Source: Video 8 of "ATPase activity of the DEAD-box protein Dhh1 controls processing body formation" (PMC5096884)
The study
Processing bodies are membrane-less cytoplasmic assemblies of RNA and mRNA-decay proteins. The authors study how the ATP cycle of Dhh1 relates to them, in yeast cells and with purified proteins in a test-tube system.

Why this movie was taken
It belongs to the purified-protein experiments; there are no cells. Recombinant wild-type Dhh1 tagged with mCherry (red; 6.25 µM) was mixed with polyU RNA (0.075 mg/mL) in 20 µL, in an assay that supplies ATP, and left for 20 min so that droplets formed before filming. After a few frames, 1.5 µL of a 150 µM stock of Not1 MIF4G was added. This is a purified, non-fluorescent domain (residues 754–1000) of Not1, the scaffold of the CCR4-NOT complex. Companion movies add RNase A or storage buffer alone. Single panel, wide-field fluorescence, 60× objective; 10 s between frames, played at 3 frames per second. No clock or scale bar is visible in the frames supplied; the exact frame of addition is not stated.

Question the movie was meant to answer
What effect, if any, does adding Not1 MIF4G have on pre-formed Dhh1 droplets?

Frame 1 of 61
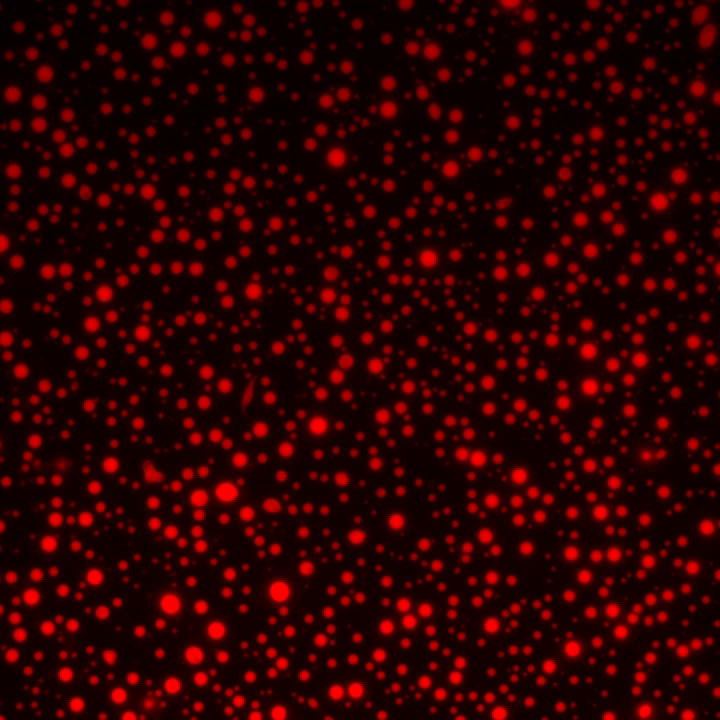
Dhh1 has condensed with RNA into a dense population of droplets, with no cell machinery present. Dhh1 is a DEAD-box ATPase whose two RecA-like domains close around ATP and RNA. From other work, its low-complexity tails help it assemble, and a long polyU strand can hold many Dhh1 molecules, so ATP-bound Dhh1 and RNA can form a multivalent network. Dhh1 hydrolyses ATP very slowly alone, which should keep it clamped on RNA. Not1 MIF4G binds its RecA core and stimulates hydrolysis, favouring RNA release. The experiment asks whether this activator changes droplets that already exist. The addition brings MIF4G to roughly 10 µM, nearly twofold over Dhh1, while diluting the mix only about 7%.

This first frame presumably shows the state before addition. Dhh1-mCherry is concentrated in hundreds of separate, mostly round bodies against dark surroundings, although dilute Dhh1 may fall below the display range. Roundness suggests surface tension and a liquid-like interior, but one frame cannot show fusion or exchange. The wide size range probably reflects growth and coalescence during the 20 min incubation. Larger droplets look brighter partly because wide-field imaging collects light through their full depth. A few elongated or ragged bodies may be aggregates or droplets spread on the glass.

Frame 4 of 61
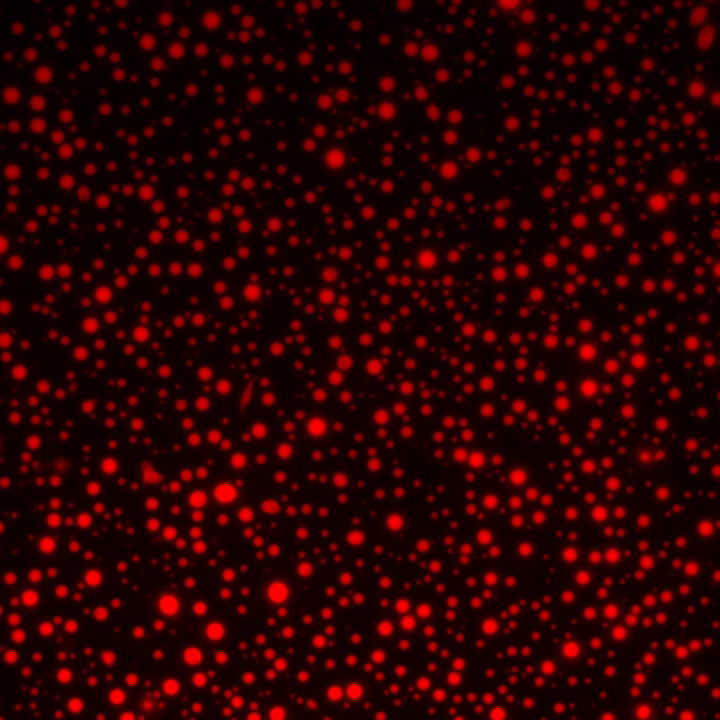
The Dhh1-RNA droplets are holding steady: over these 30 s the same bodies keep their sizes, brightness and neighbours, apart from a small shift of the whole field together. No pair is clearly seen to fuse, and none shrinks or disappears; one small droplet becomes larger and brighter, probably by taking up a droplet that settled onto it. This is the baseline against which MIF4G must be judged. Total fluorescence is unchanged, so bleaching and spontaneous dissolution are negligible on this timescale and a rapid later loss would need another cause. The stability fits Dhh1 turning over ATP slowly on its own and remaining bound to RNA, though molecules could still be exchanging with the solution unseen.

The droplets barely move relative to one another, so they have probably settled on the glass, which would limit encounters and fusion. One large droplet stays oval and the ragged bodies stay ragged; slow relaxation, adhesion to the glass or, for the oval one, two overlapping droplets could explain this. Nothing yet indicates that MIF4G has reached this field.

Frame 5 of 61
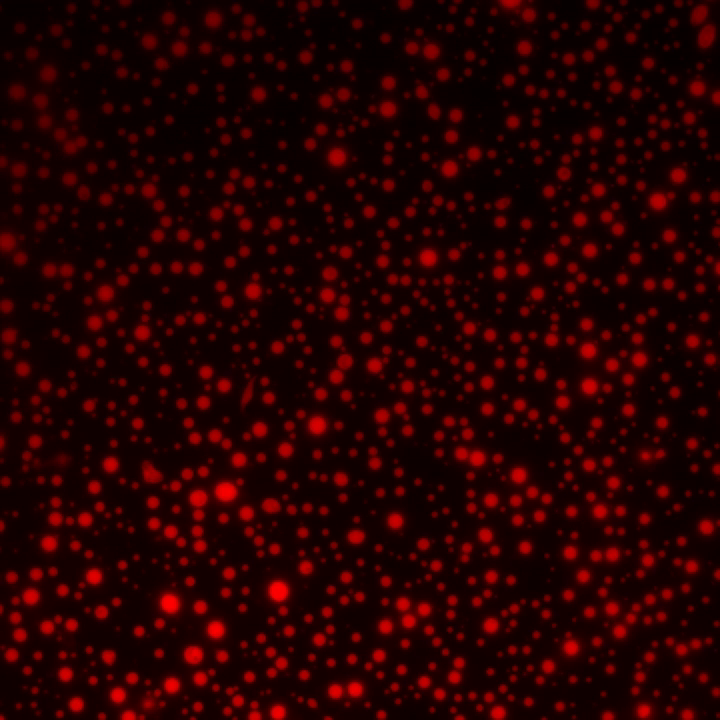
Dhh1 droplets have begun to dim across the whole field, most strongly on one side, probably because the added liquid carrying MIF4G arrives there first. Within 10 s the droplets toward the upper left lose nearly 40% of their peak brightness and the outermost become softer-edged, while those elsewhere lose about a fifth to a quarter. Bleaching should not produce such a gradient. A local focus change could add to the blur at the edge, but droplets further in dim while staying fairly sharp.

The droplets fade without shrinking, and none has clearly vanished, so Dhh1 may be thinning out through their interiors rather than only peeling from their surfaces. This is not a signature of MIF4G, however: when storage buffer alone is added in the companion movie, droplets likewise dim by about a quarter at first without clearly shrinking. Salt, dilution or an optical change during the addition may therefore cause the field-wide part, leaving only the extra loss on the affected side as a possible early MIF4G effect. Droplets nearest the affected edge also move several times farther than the rest, inward, probably carried by flow from the addition; they are therefore only loosely held.

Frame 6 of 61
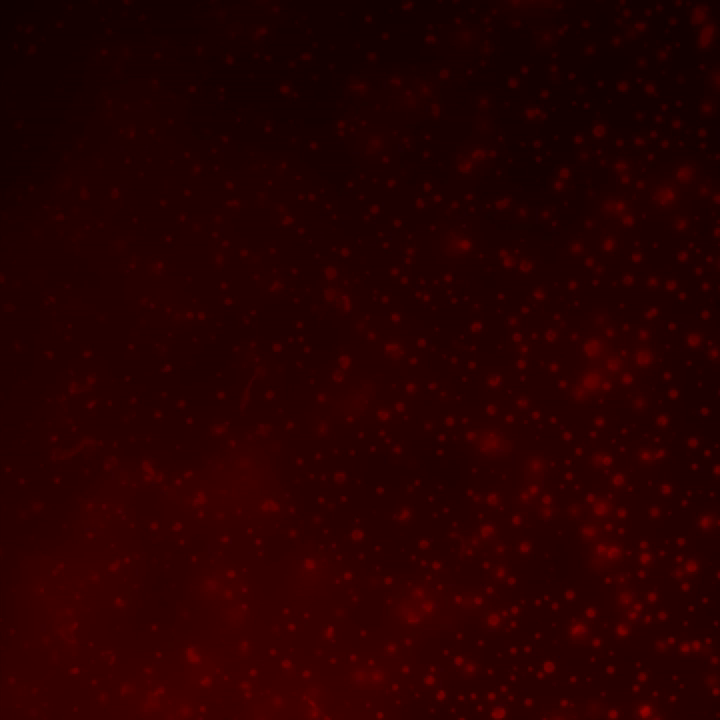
Dhh1 droplets are now dissolving across the field, fastest on the side affected first. Within 10 s the largest droplets there have disappeared or become faint clouds, while the far side keeps many compact but smaller, dimmer droplets. About nine tenths of the droplet signal present at baseline is already gone. The gradient fits MIF4G spreading across the sample.

Dhh1 is probably passing into solution: the dark space between droplets gains a diffuse haze, strongest where many large droplets stood, and total fluorescence in the field stays nearly constant as the droplets collapse. That favours dissolution in place over droplets simply being washed out of view, although droplets lifted out of focus would also add haze. Several large droplets are displaced and smeared in the inward flow while small neighbours stay put, so shear may help disperse loosened material.

Buffer alone also raises a haze and shrinks droplets somewhat in its companion movie, but there the droplets lose only a little over half of their signal. The further loss here fits MIF4G stimulating ATP hydrolysis and breaking many crosslinks at once. Ragged bodies persist as faint outlines, perhaps less dynamic material. Droplets now shrink as well as fade, unlike at frame 5.

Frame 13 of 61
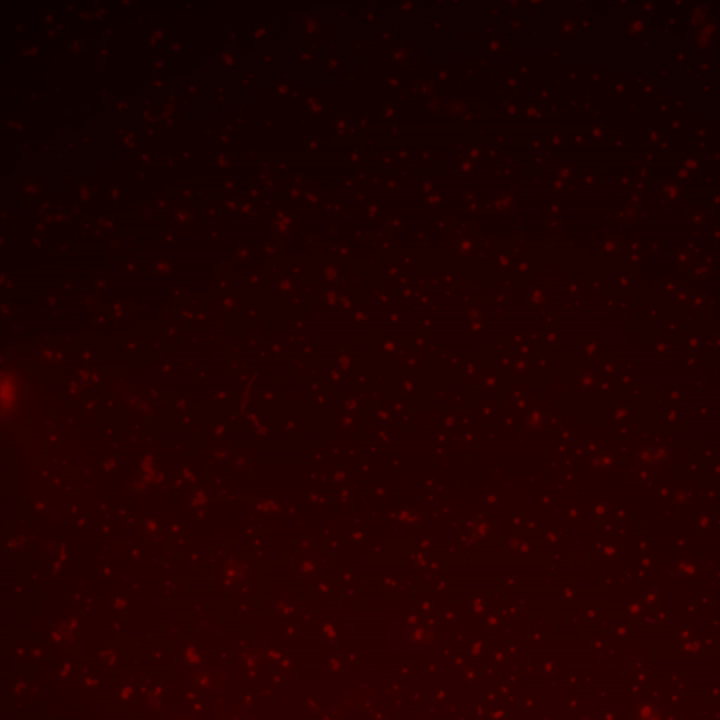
Dhh1 droplets have now collapsed across the whole field, and the fast phase is over. Within 10 s of the previous frame, the far side lost its large droplets and most of its remaining droplet material too, leaving only about 3% of the original droplet signal, while a diffuse haze spread between the survivors. Total fluorescence hardly changed in that step, which supports Dhh1 passing into solution, and the far side's delayed collapse supports MIF4G sweeping across the sample.

Over the next minute the haze thins, probably as freed Dhh1 mixes into the surrounding liquid, while the small remnants regain Dhh1. At fixed sites their signal above the haze rises gradually by about a third from its minimum at frame 8, without sharpening, and nearly all brighten, even on the side hit first. A fading haze or refocusing does not explain that. Some Dhh1 is probably rebinding as a locally high MIF4G or salt dose evens out; a smaller recovery also follows buffer alone. Blurred fragments also drift in and come to rest, adding new spots.

Many remnants are angular or clustered, and a thin strand persists, suggesting a less dynamic or glass-bound fraction that resists MIF4G. The bright blurred body entering at the left edge is probably out-of-focus material carried in, not local growth.

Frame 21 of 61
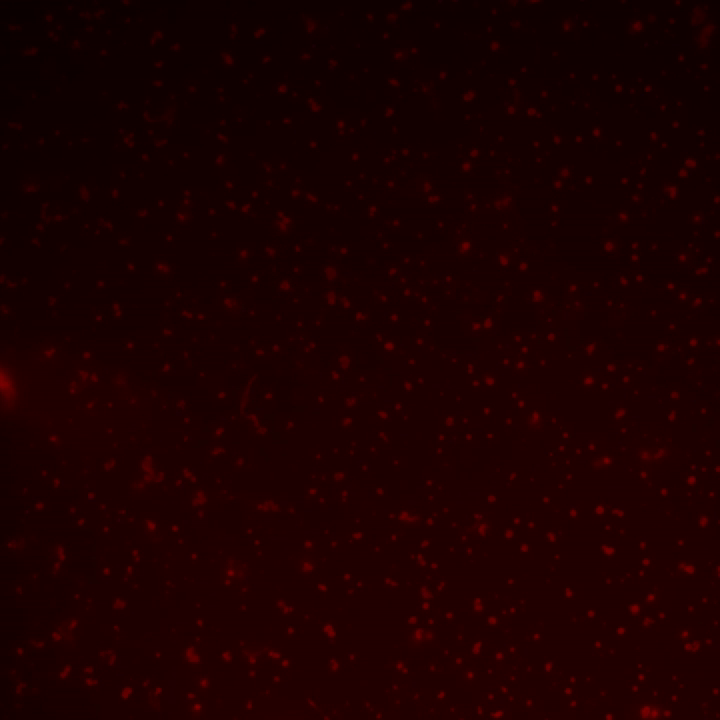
Dhh1 stays mostly dispersed: over these 80 s the large droplets do not re-form, and most remnants keep their places and shapes. They do, however, go on gaining a little Dhh1. Their signal above the haze rises by roughly another tenth and then levels off by about frame 18, close to one and a half times its lowest value after the collapse. A few small bodies also appear between the fixed ones, more simply explained by fragments settling than by new droplets.

Limited rebinding or re-condensation onto existing remnants therefore remains likely, but it stops far short of rebuilding the network: only about 6% of the original droplet signal is in compact bodies. If the assay still supplies ATP, that ceiling suggests MIF4G keeps cycling Dhh1 off RNA faster than a network can rebuild. The angular clusters and thin strand keep their outlines, which supports a glass-bound or less dynamic fraction that MIF4G does not readily dissolve.

The diffuse haze continues to thin slowly, most likely as freed Dhh1 spreads through the liquid. The blurred body at the left edge lingers and shifts only slightly, so it is probably caught there rather than flowing past.

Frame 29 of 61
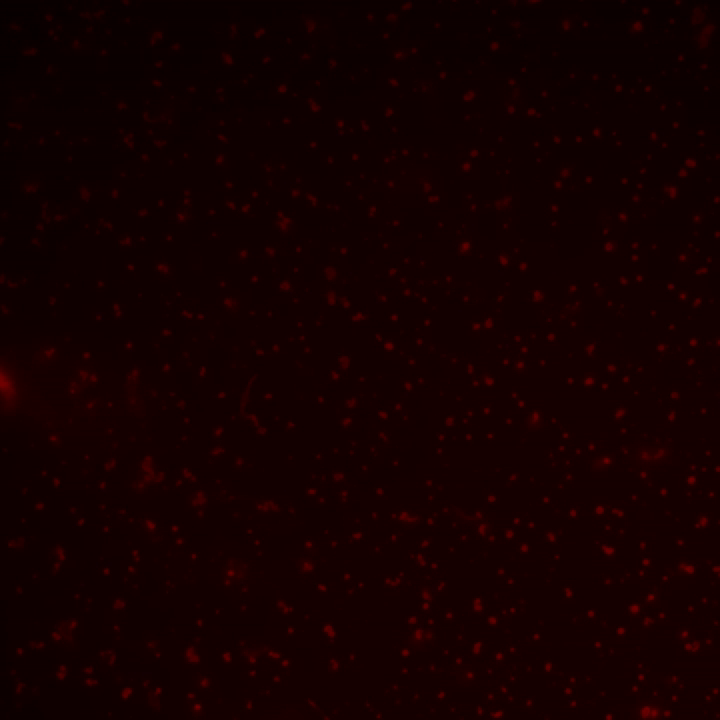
Dhh1 remains dispersed about four minutes after the collapse began: over these 80 s no large droplets return, and nearly all the remnants keep their positions and outlines. The remnants neither grow nor merge, so the earlier partial regain of Dhh1 has ended. Continued MIF4G-stimulated cycling off RNA would explain this, although the movie does not measure ATP, and exhausted ATP could also prevent reassembly.

The main change is in the diffuse Dhh1 haze, which thins faster than in the previous 80 s, most clearly on the side where it had been strongest. It fades far more than the remnants, most of which dim by less than a tenth. The body caught at the left edge shows no loss of its own signal once the falling haze is allowed for. Bleaching is therefore too weak to account for the haze, which favours freed Dhh1 leaving the imaged layer. Because the loss speeds up, bulk mixing or drift of the liquid probably adds to diffusion.

The clusters and the thin strand persist, so any further dissolution of this resistant fraction is slow. A faint wisp has built up in place on the left beside a fixed spot; it is probably loose dispersed material caught there, not a new droplet.

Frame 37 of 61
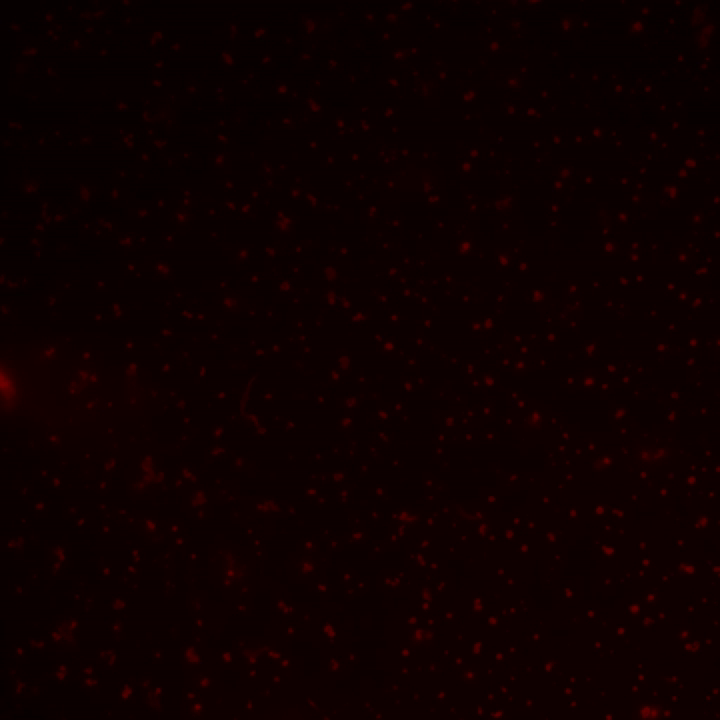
Dhh1 stays dispersed more than five minutes after the collapse began. No large droplets return, and nearly all remnants, including the clusters and thin strand, keep their positions and outlines. With MIF4G still present, Dhh1 and RNA therefore show no sign of rebuilding a droplet network, although ATP exhaustion remains an alternative to continued cycling off RNA.

The diffuse Dhh1 haze thins substantially again, losing more than half of what remained above the background, so freed protein is still leaving the imaged layer, probably by spreading and mixing through the liquid. The remnants also dim by about a tenth across the field without visibly breaking up. Bleaching alone is a poor explanation, because the body at the left edge keeps its own signal over the same period. The remnants are more probably losing Dhh1 slowly to the solution, whose free Dhh1 is falling around them. The faint wisp on the left weakens but stays where it formed, beside a fixed spot, consistent with loose material held there and gradually dispersing rather than a new condensate.

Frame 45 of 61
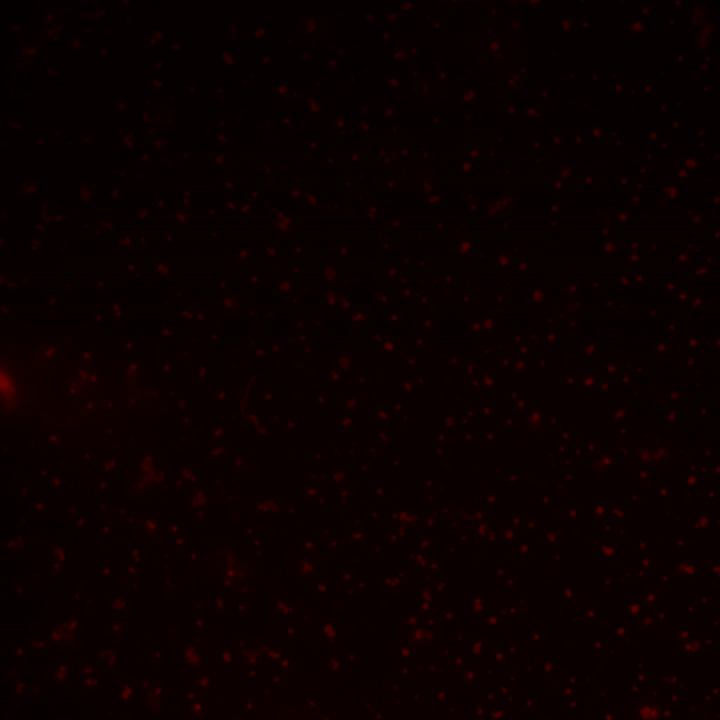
Dhh1 remains dispersed nearly seven minutes after the collapse began. No droplets return, and almost every remnant, including the clusters and thin strand, keeps its place and outline. Most Dhh1 is dissolved in the liquid, and a small fraction stays in compact bodies that are lost only slowly; these may be residues of droplets that gave up most of their Dhh1 in the fast phase, since most sit where droplets stood before.

The diffuse Dhh1 haze is now close to background, so little further spreading can be seen. The remnants dim gradually across the field, by somewhat under a tenth, and a few of the faintest become hard to detect. They dim in place without breaking up. Slow loss of Dhh1 into the depleted solution fits this better than bleaching, because the blurred body at the left edge does not dim.

That body stays put. Liquid droplets this large dispersed within tens of seconds, so it is probably an aggregate or otherwise resistant Dhh1 material, although being out of focus hides its structure.

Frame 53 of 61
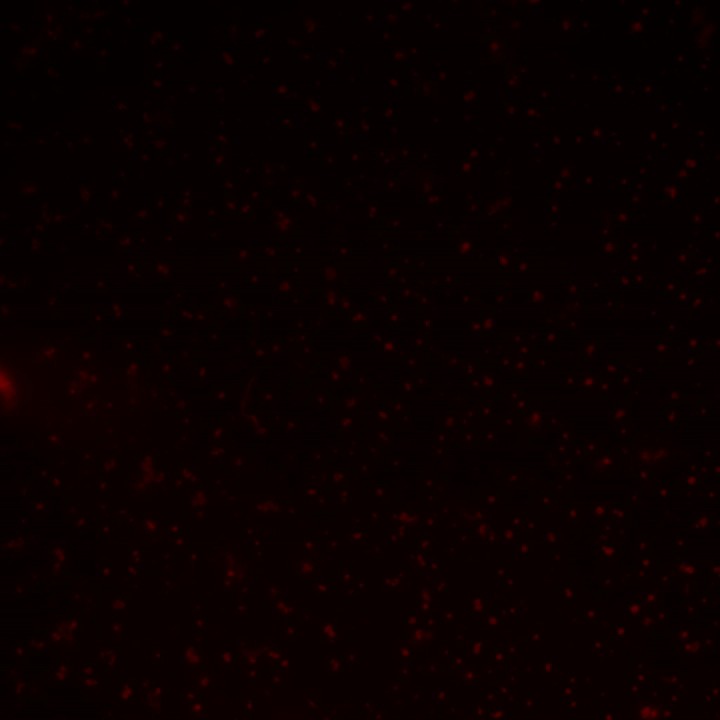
Dhh1 has not visibly changed state: about eight minutes after the collapse began, no droplets have returned, and the remnants, clusters and thin strand keep their places and outlines. With the haze already near background, the only trend is a further slight dimming of the remnants, with a few of the faintest slipping below detection. The body at the left edge still does not dim, so slow loss of Dhh1 remains a better reading than bleaching.

The original droplets formed within a 20 min incubation, and nothing has begun to regrow here. That fits a solution in which Dhh1 and RNA no longer condense, but it does not by itself exclude mixing, because droplets washed away would not return either. Nor does it separate continued MIF4G-driven release of RNA from exhausted ATP; fresh ATP or removal of MIF4G would be needed.

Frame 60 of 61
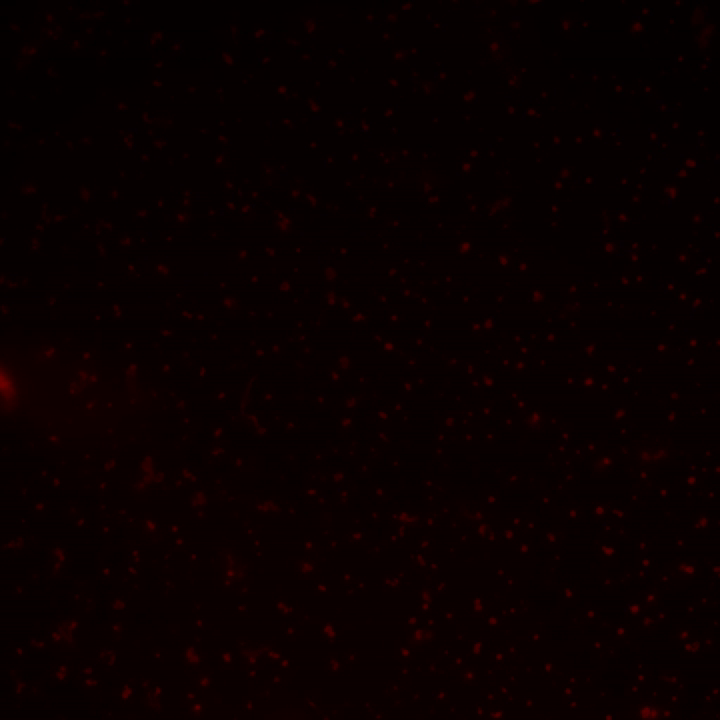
Dhh1 remains dispersed about nine minutes after the collapse began, and the system is nearly settled. No droplets return, and the remnants, clusters and thin strand stay in place, still dimming very slightly. Since their brightest point near frame 20 the better-resolved remnants have lost about a quarter to a third of their signal, while the body at the left edge has not dimmed once the haze is allowed for. Slow loss of Dhh1, more than bleaching, therefore explains the fading; small droplets in buffer alone fade similarly, so this slow loss need not be due to MIF4G.

Over the whole movie, Dhh1 droplets that were stable before the change lose about 97% of their signal within 30 s, as a front crosses the field, regain a little over the next two minutes, and do not rebuild. Buffer alone removes somewhat more than half of the droplet signal in its companion movie and leaves most droplets visible, so mixing contributes but does not account for the near-complete collapse.

This is what MIF4G should do if it drives Dhh1 through ATP hydrolysis and off RNA, removing the crosslinks that hold the droplets together. The movie shows the dispersal but not the hydrolysis. From other work, droplets of catalytically dead Dhh1 resist Not1 (PMC6366900), which supports that link; a MIF4G unable to bind Dhh1 would test it further.

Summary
Dhh1 and polyU RNA form droplets because ATP and RNA binding let many Dhh1 molecules join one network; from other work, ATP also strengthens Dhh1-Dhh1 contacts (PMC9156751). Dhh1 alone hydrolyses ATP slowly, so the network should last. The droplets are stable from 0 to 30 s. At 40 s they dim across the field, most on one side, without shrinking, presumably as the added MIF4G arrives. By 50 s most large droplets on that side are gone or reduced to clouds, and diffuse Dhh1 appears between them; by 60 s the far side has collapsed too and about 97% of the droplet signal is lost. Total fluorescence barely changes between 40 and 60 s, so Dhh1 is mostly released in place. From about 70 to 180 s the small fixed remnants regain Dhh1, to about one and a half times their minimum, then slowly lose it. The haze thins, fastest between about 3 and 6 min, probably as freed Dhh1 spreads and mixes into the liquid. No large droplets return by 590 s. MIF4G stimulates Dhh1's ATPase, so it probably drives Dhh1 off RNA and removes the crosslinks. The movie shows dispersal, not hydrolysis or RNA release.

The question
Adding MIF4G is followed by rapid, nearly complete and lasting loss of pre-formed Dhh1 droplets. Frames 1–4 give the stable baseline, frames 5–7 the collapse, and frames 13–60 the lack of recovery. The buffer-only companion shows that the addition itself is not neutral: droplets dim, a haze appears, and somewhat more than half of the droplet signal is lost within about 30 s. Most of those droplets nevertheless stay visible and persist, so buffer and mixing explain part of the early fading but not the near-complete collapse, which is best assigned to MIF4G. The stronger flow seen in this field could still add to it. RNase A in its companion also dissolves the droplets, over minutes. Whether ATP hydrolysis is required cannot be judged here; from other work, droplets of catalytically dead Dhh1 resist Not1 (PMC6366900). Small remnants persist, so dispersal is not total.

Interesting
1. Some Dhh1 material resists. Ragged bodies and a thin strand already present at frame 1 keep their sites to frame 60, while round droplets collapse. They may be aggregated or glass-bound Dhh1; other work finds dynamically arrested subpopulations under some conditions, though not with fresh polyU droplets (PMC9156751). I am confident of the persistence, less so of the cause. Photobleaching recovery before addition, passivated glass and labelled RNA would test it.

2. The remnants partly refill after the collapse. Nearly all gain signal between frames 8 and 18 while the haze around them falls, without sharpening, and then fade slowly. Dhh1 may rebind as a locally high MIF4G or salt dose evens out, then leak away as free Dhh1 is diluted. Confidence in the rise is good, in the cause low, and buffer alone gives a smaller rise. Pre-mixed MIF4G in a flow cell, with labelled MIF4G, would test it.

3. Collapse takes only about 10–20 s locally, and MIF4G's stimulation of Dhh1 is reported to be fairly weak (PMC13586536, fission yeast proteins). If turnover is slower than the collapse, losing a fraction of the crosslinks may suffice, MIF4G binding itself may weaken the network, or salt in the buffer may help. This is a guess. Compare dispersal with measured ATPase rates across MIF4G doses, using hydrolysis-dead Dhh1 and non-binding MIF4G.

